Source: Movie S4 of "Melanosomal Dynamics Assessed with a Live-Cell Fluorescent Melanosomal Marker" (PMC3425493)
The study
The authors tag the melanosomal membrane protein OA1 with a fluorescent protein and use it to follow melanosomes (pigment organelles) in living cultured primary human epidermal melanocytes, alone or together with primary human keratinocytes.

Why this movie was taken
To watch labelled melanosomes in a live co-culture. Only the melanocytes were transduced with OA1-GFP; keratinocytes were seeded unlabelled the day before. A and B are phase contrast, where melanosomes appear as dark particles; C and D are the synchronised GFP fluorescence, where they appear bright. B and D are 200% enlargements of the dashed boxes shown early in A and C. M marks a melanocyte and K a keratinocyte. Widefield images were taken every 10 min at 37°C and 5% CO2, played at 10 frames per second; no clock is printed. Scale bar 20 µm (A, C). Brightness in D differs from C and is not constant between the first and last frames, so its grey levels should not be compared over time.

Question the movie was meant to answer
How do the melanocyte, its processes and the labelled melanosomes behave near the keratinocyte over time, and does any labelled material change cells?

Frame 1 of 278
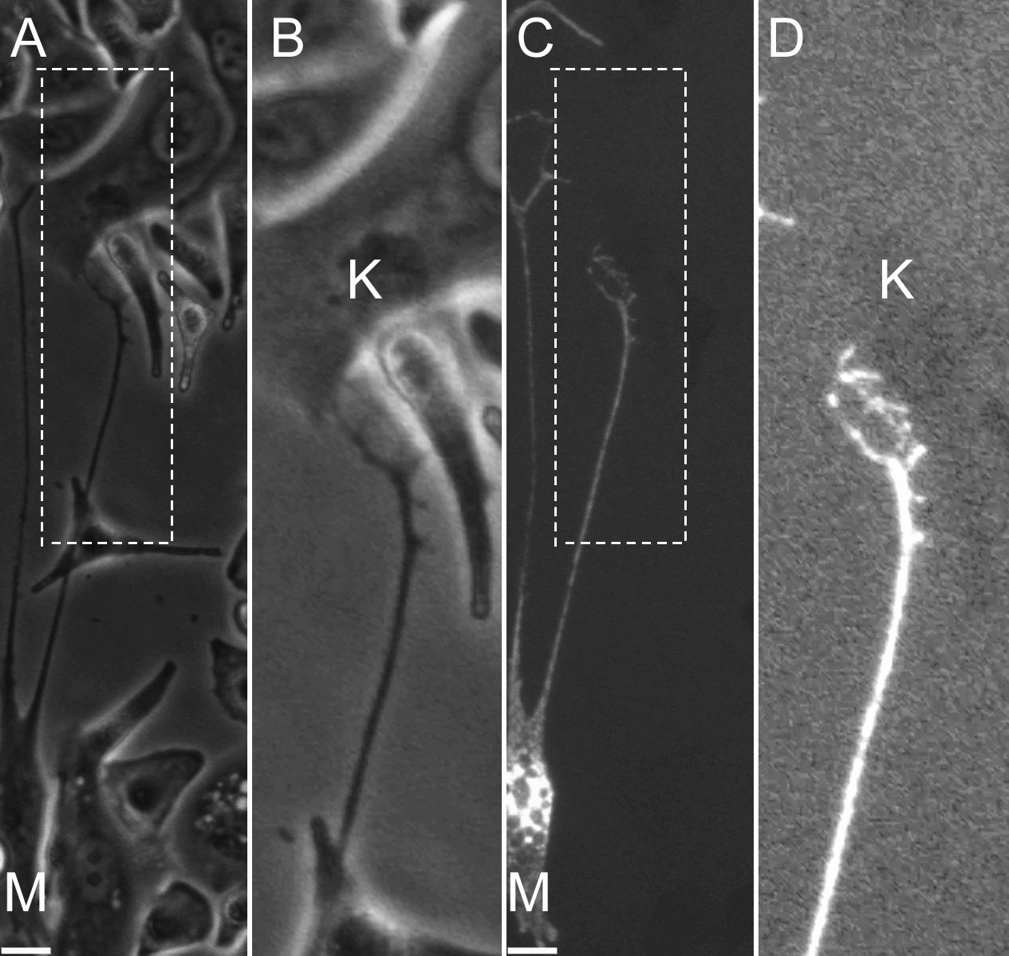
This co-culture recreates part of the skin's pigment partnership: a melanocyte makes melanosomes and ships them along its dendrites to keratinocytes, which take up the pigment. In melanocytes generally, kinesin and dynein carry melanosomes both ways along dendritic microtubules, and Rab27a, melanophilin and myosin Va hold them in the actin-rich periphery. How pigment then crosses is debated: shed packets, exocytosis and re-uptake, or engulfment of dendrite tips. Because only melanocytes made OA1-GFP, labelled material that settles inside a keratinocyte and no longer connects to the melanocyte would suggest transfer, and about 46 hours of filming gives time to look for it.

At the start, the melanocyte is already strongly polarised. Its body holds most of the OA1-GFP, packed around unlabelled round spaces that are probably vacuoles, and it sends out two thin dendrites. One runs roughly 170 µm to the edge of keratinocyte K, where it frays into a branched tip with short filopodium-like side spikes, as if exploring or gripping that surface. Label fills this dendrite almost continuously, so single melanosomes cannot be resolved, and some signal may be OA1-GFP in the plasma membrane. K shows no separate labelled spots, so the cells appear to be in contact with no transfer evident yet.

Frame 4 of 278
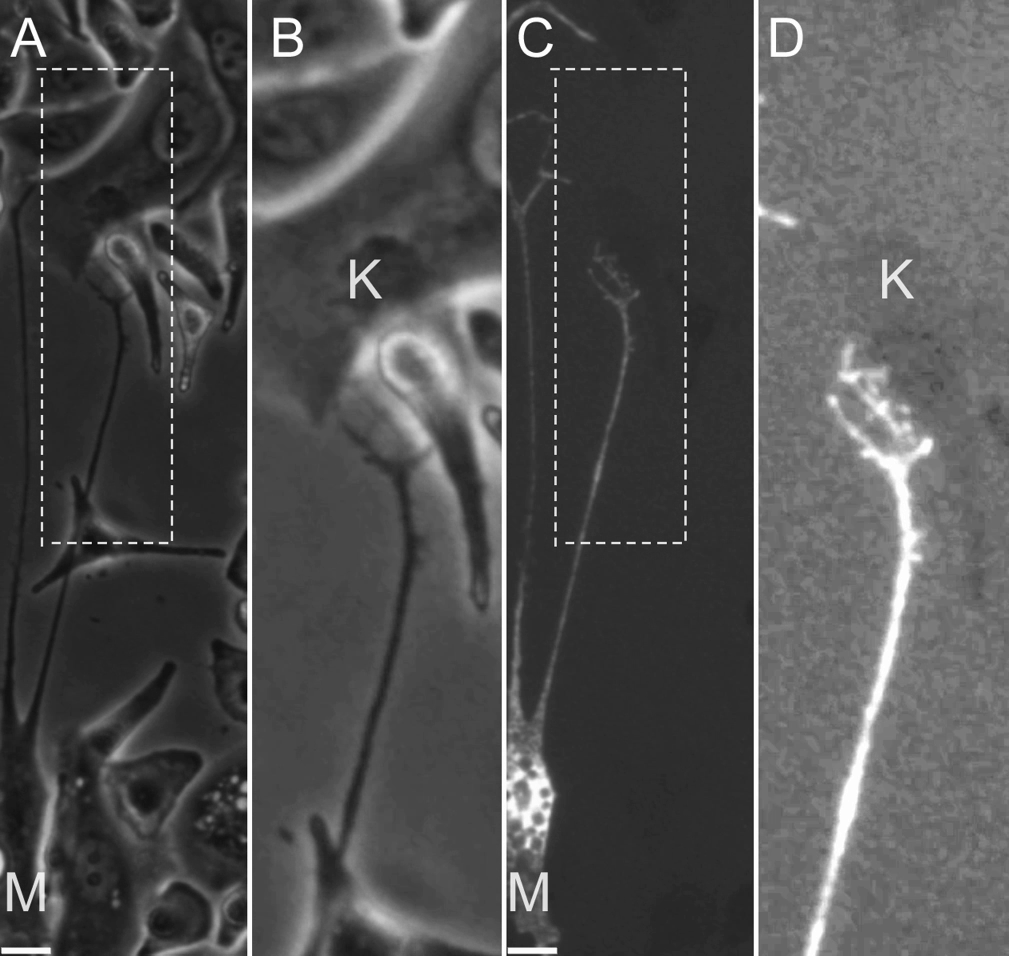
The melanocyte keeps its long dendrite in place and remodels only the actin-rich end of it. Over these 30 minutes the shaft barely moves, while near the keratinocyte the terminal fork opens into a wider Y. One short side branch lengthens into a blunt, labelled spur, a small new one buds from the opposite arm, and the spikes along the neck are rearranged, with the upper one lost. This fits filopodia turning over by actin assembly and retraction while a stable core, probably microtubules, holds the shaft, so the tip can keep sampling K's surface.

OA1-GFP fills the new spur as it extends, either as membrane label or as melanosomes entering it; widefield images cannot separate these. The shaft label is now slightly uneven, possibly groups of melanosomes on the move, but 10-minute sampling is too slow to follow individual runs. Every labelled branch still appears joined to the dendrite, so transfer is not evident.

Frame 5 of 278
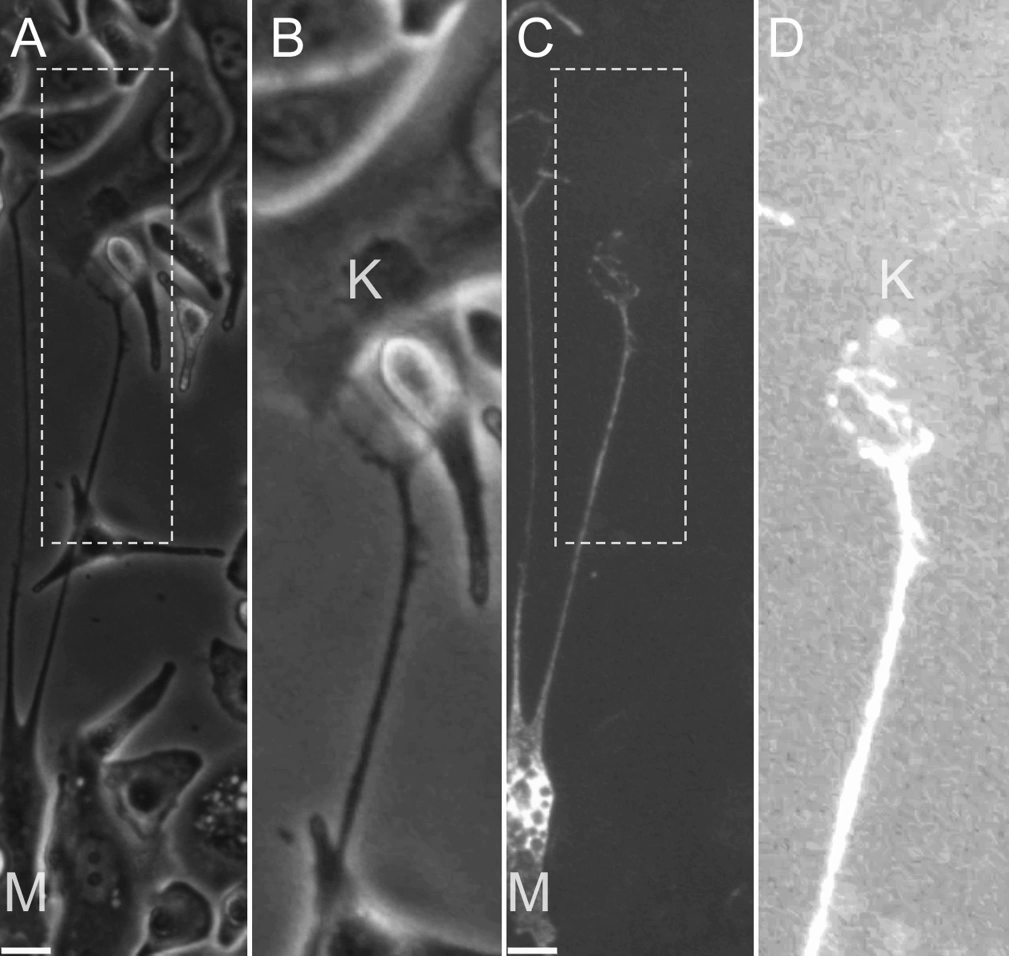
The dendrite tip is breaking up into beads where it meets K, the first hint that labelled material might leave the melanocyte. Within 10 minutes the smooth outer arm of the fork becomes a row of OA1-GFP spots, and its outline in phase contrast also looks more granular. The spike at the far end is reduced to a spot with no visible link to the branch. This could be melanosomes clustering into swellings, or a thin arm pinching between them as membrane tension rises. Thin bridges may still join the beads below detection.

A rounder bright spot also appears about 9 µm beyond the last labelled spike, over K's margin, but it is a poor candidate for transfer. In this one frame unlabelled cells glow too, so extra light has entered the fluorescence image. The spot sits on the rim of a rounding, phase-bright cell, which probably scatters that light, and another new spot lies in open space beside the shaft. Only OA1-GFP that persists, or moves with K, would support uptake.

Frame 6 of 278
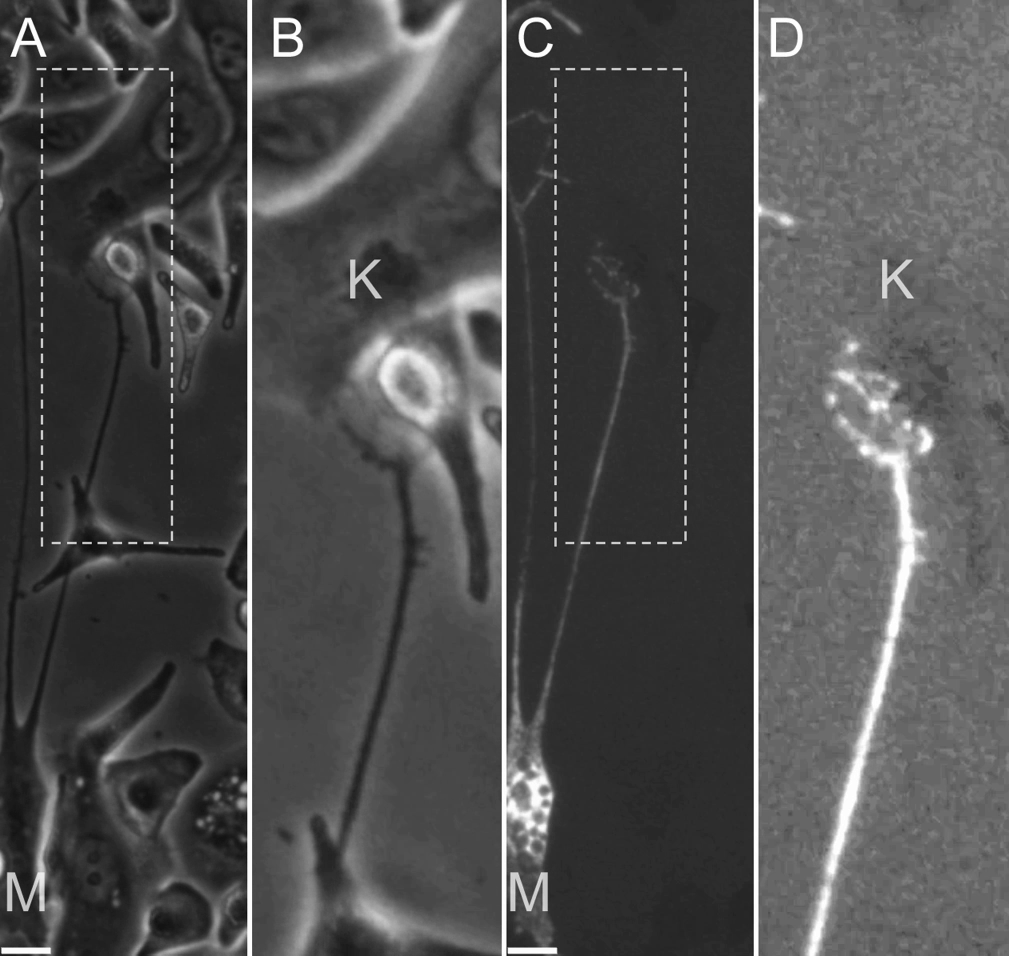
The candidate for transfer has not lasted: the rounder spot over K's margin is gone after 10 minutes, together with the glow of the unlabelled cells and the spot in open space beside the shaft, while dimmer labelled beads remain. All of these were therefore probably scattered light rather than OA1-GFP, and uptake is not supported.

The dendrite tip, in contrast, stays beaded in the same place, so the beading is a lasting change and its arms are probably anchored. Phase contrast shows dark granules matching the outer arm, along the edge of a thin, fan-like sheet whose owner is unclear. Beside it, the phase-bright, teardrop-shaped cell end becomes rounder and a ruffle-like rim brightens, so neighbouring cells are moving against the tip. The short inner arm is now a curled, labelled hook with a gap at its base: it may be pinching off, or a thin link may lie below detection. The neck spikes keep turning over while the shaft holds.

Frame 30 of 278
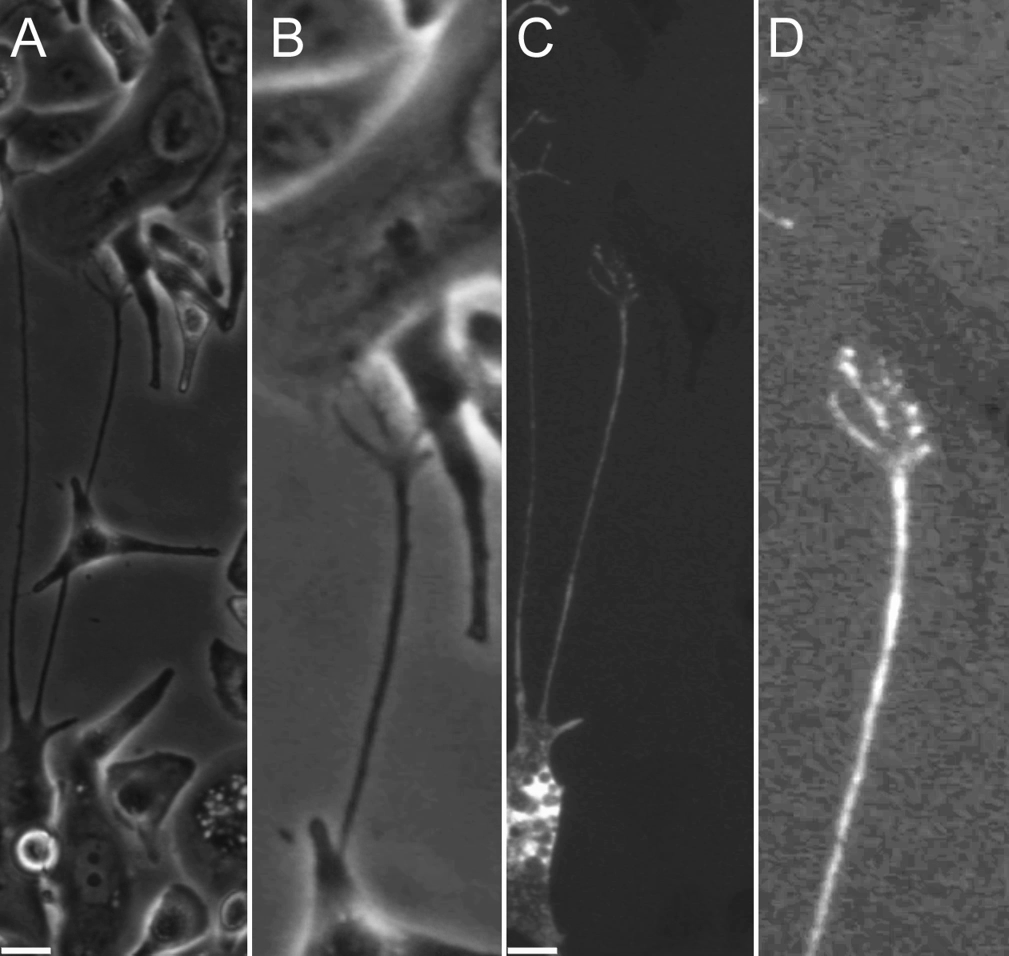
The cell touching the dendrite tip appears to divide during these four hours. It pulls in to a phase-bright sphere within 40 minutes, leaving a thin remnant of its process, blebs violently by about two hours, then flattens again and regrows a dark process along nearly the same path. Blebbing also occurs in apoptosis, but this recovery, with an extra rounded cell that appears beside it and then spreads, favours mitosis. The earlier rounding was probably its start rather than a neighbour pushing on the tip.

The melanocyte keeps its tip there throughout, so its hold does not depend on that cell. The fan-like sheet is gone and was probably the rounding cell's. The terminal arms now form a claw of slender branches: the outer arm is smoothly labelled again, the others beaded. The hook is no longer distinct and the neck spikes have retracted, so the beading was partly reversible and pinching-off remains unsupported. In the last 80 minutes the melanocyte body sends out a labelled side process beside the dendrite bases, which reaches about 24 µm and has already shrunk to about 17 µm by the end. No separate OA1-GFP spot persists in K.

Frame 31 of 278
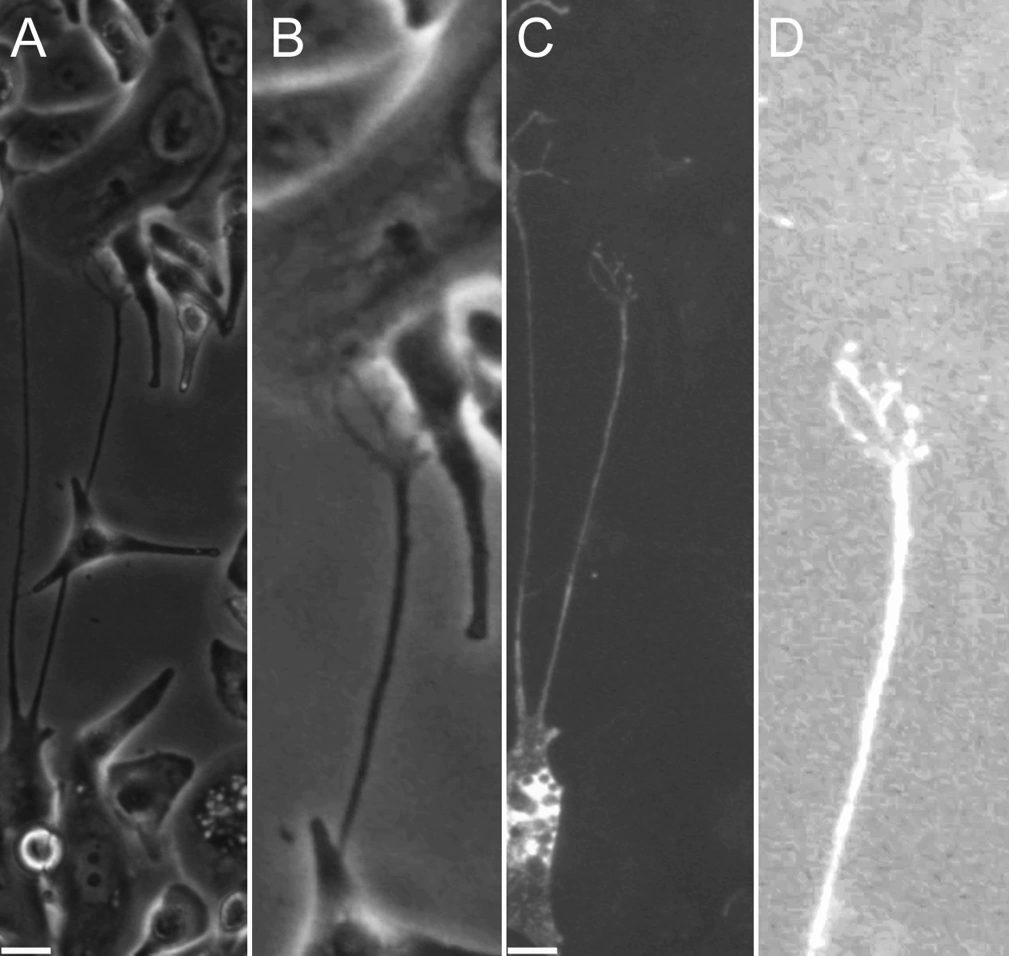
The melanocyte gives up its new side process about an hour and a half after making it. Within 10 minutes the process beside the dendrite bases shortens from about 17 µm to a small, curled stub in both phase contrast and OA1-GFP, while both long dendrites hold. It was probably an exploratory, actin-based protrusion that failed to gain adhesion or microtubule support; a dip in focus would not shorten it in both channels.

The claw on K keeps its footing, but its arms shift. The outer arm looks beaded again, and a forked inner branch looks more continuous. Unlabelled cells glow again in this frame, so extra light has raised the whole fluorescence image and some links may be newly visible rather than newly formed, which further weakens the case for pinching-off.

The same extra light explains a faint spot and streak over K just beneath its nucleus and a spot in open space by the shaft. Both lie exactly where spots appeared in the earlier glowing frame, more than four hours before, so they are fixed light-scattering features and not transferred label.

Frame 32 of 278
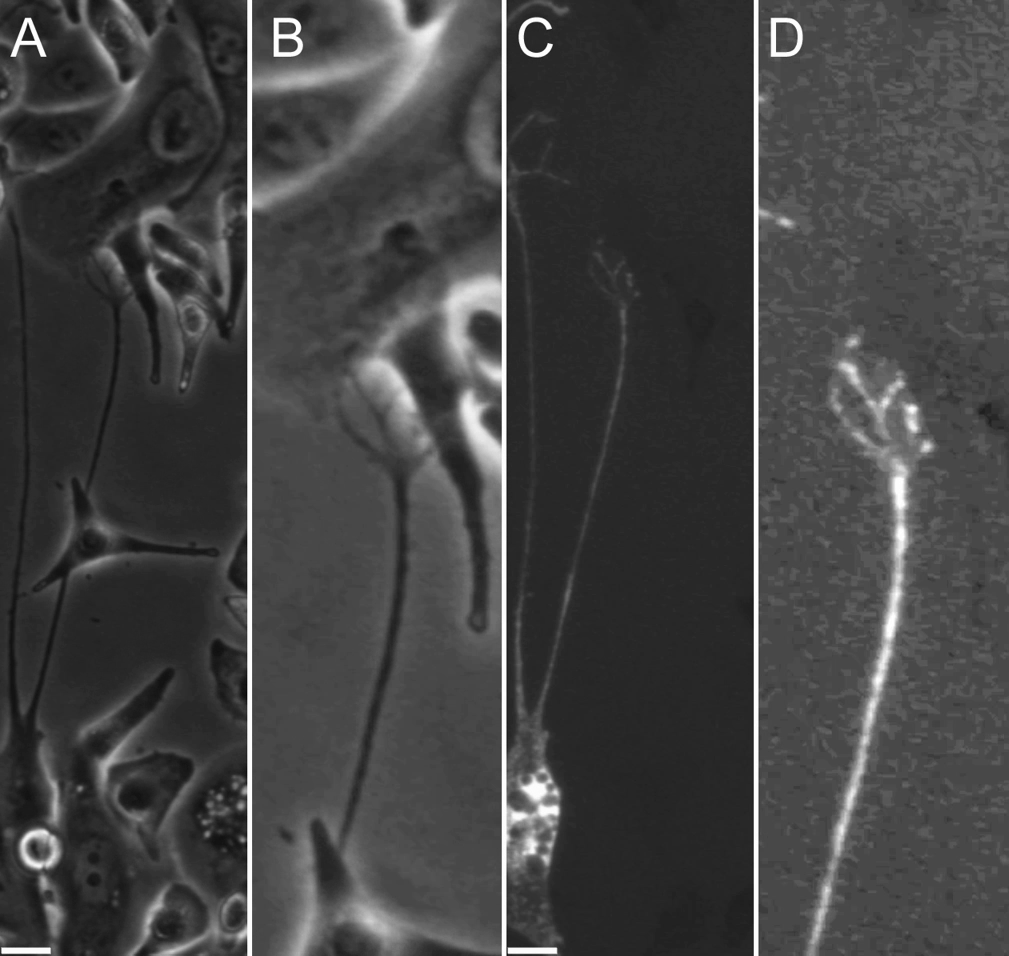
The faint spot and streak beneath K's nucleus are gone after 10 minutes, and so are the spot in open space by the shaft and the glow of unlabelled cells. The thin labelled claw branches remain visible, so what vanished was scattered light rather than OA1-GFP. Uptake remains unsupported.

The melanocyte almost finishes withdrawing its side process, leaving only a slight bump beside the dendrite bases, while both dendrites stay put. This strengthens the reading of a brief protrusion that never stabilised.

The claw keeps its branching plan on K, so its main arms are probably anchored. Within it, OA1-GFP shifts locally: the rounded beads on the arm nearest the dark neighbouring process become a short, elongated segment, perhaps melanosomes regrouping or a swelling flattening. Gaps at that segment's base and below the outermost spot may hide thin links, so they do not show detachment.

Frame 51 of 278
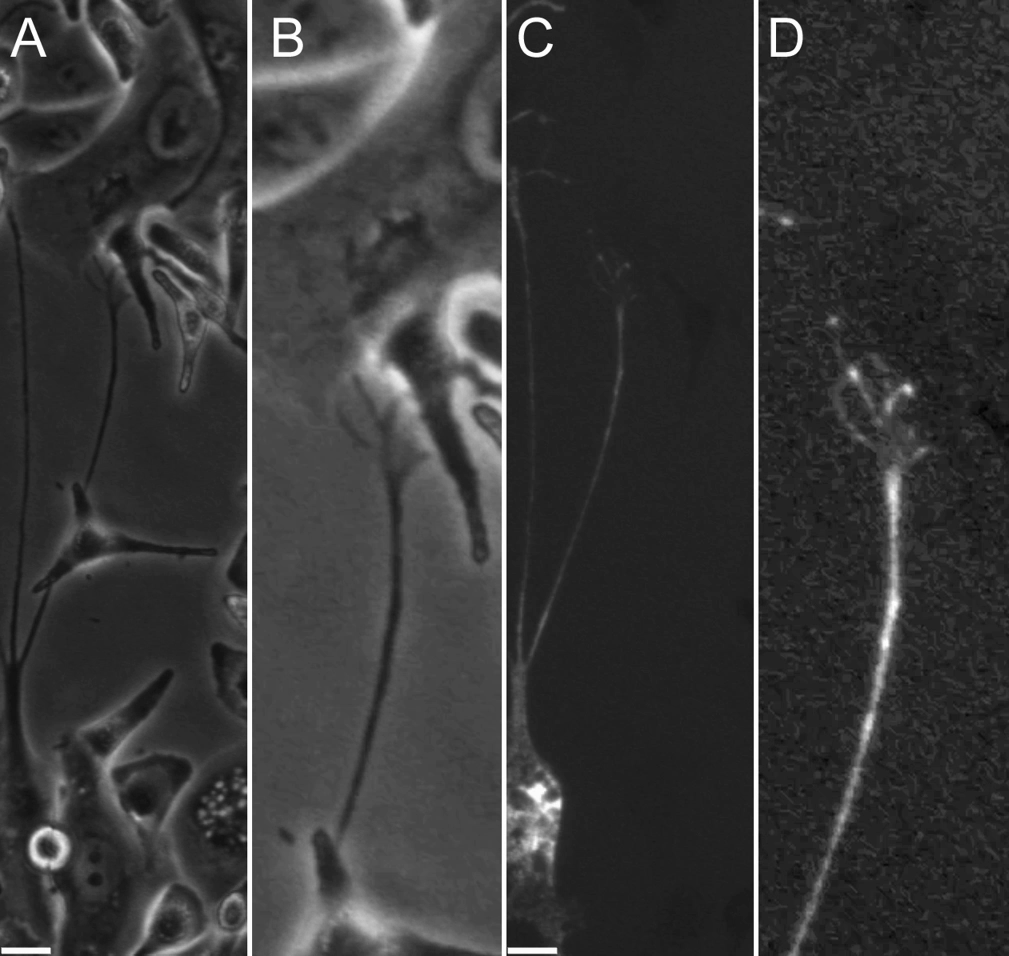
Over about three hours the melanocyte trims the claw while keeping its grip. The arm nearest the neighbouring dark process breaks into beads, then largely disappears, leaving a short spike; the other arms stay anchored but look thinner. That neighbour's process also shortens by about 14 µm, so lost contact or pulling could have contributed, though ordinary actin turnover would suffice.

A labelled spot at the end of the outermost arm creeps about 5 µm farther over K. A faint trail points back to the claw, so it is probably the tip of a very thin filopodium. Unlike the earlier spots, it persists, but possible continued attachment means transfer is not shown. A ragged phase-dark patch grows inside K's outline without matching OA1-GFP, so it is not evidence of labelled pigment uptake; a fold or local thickening is possible.

At the body, the dendrites' branch point moves about 20 µm outward as the shoulder narrows into a stalk, probably through cytoskeletal reshaping or the dendrite bases zipping together. The shaft's label also becomes patchier, consistent with melanosomes regrouping.

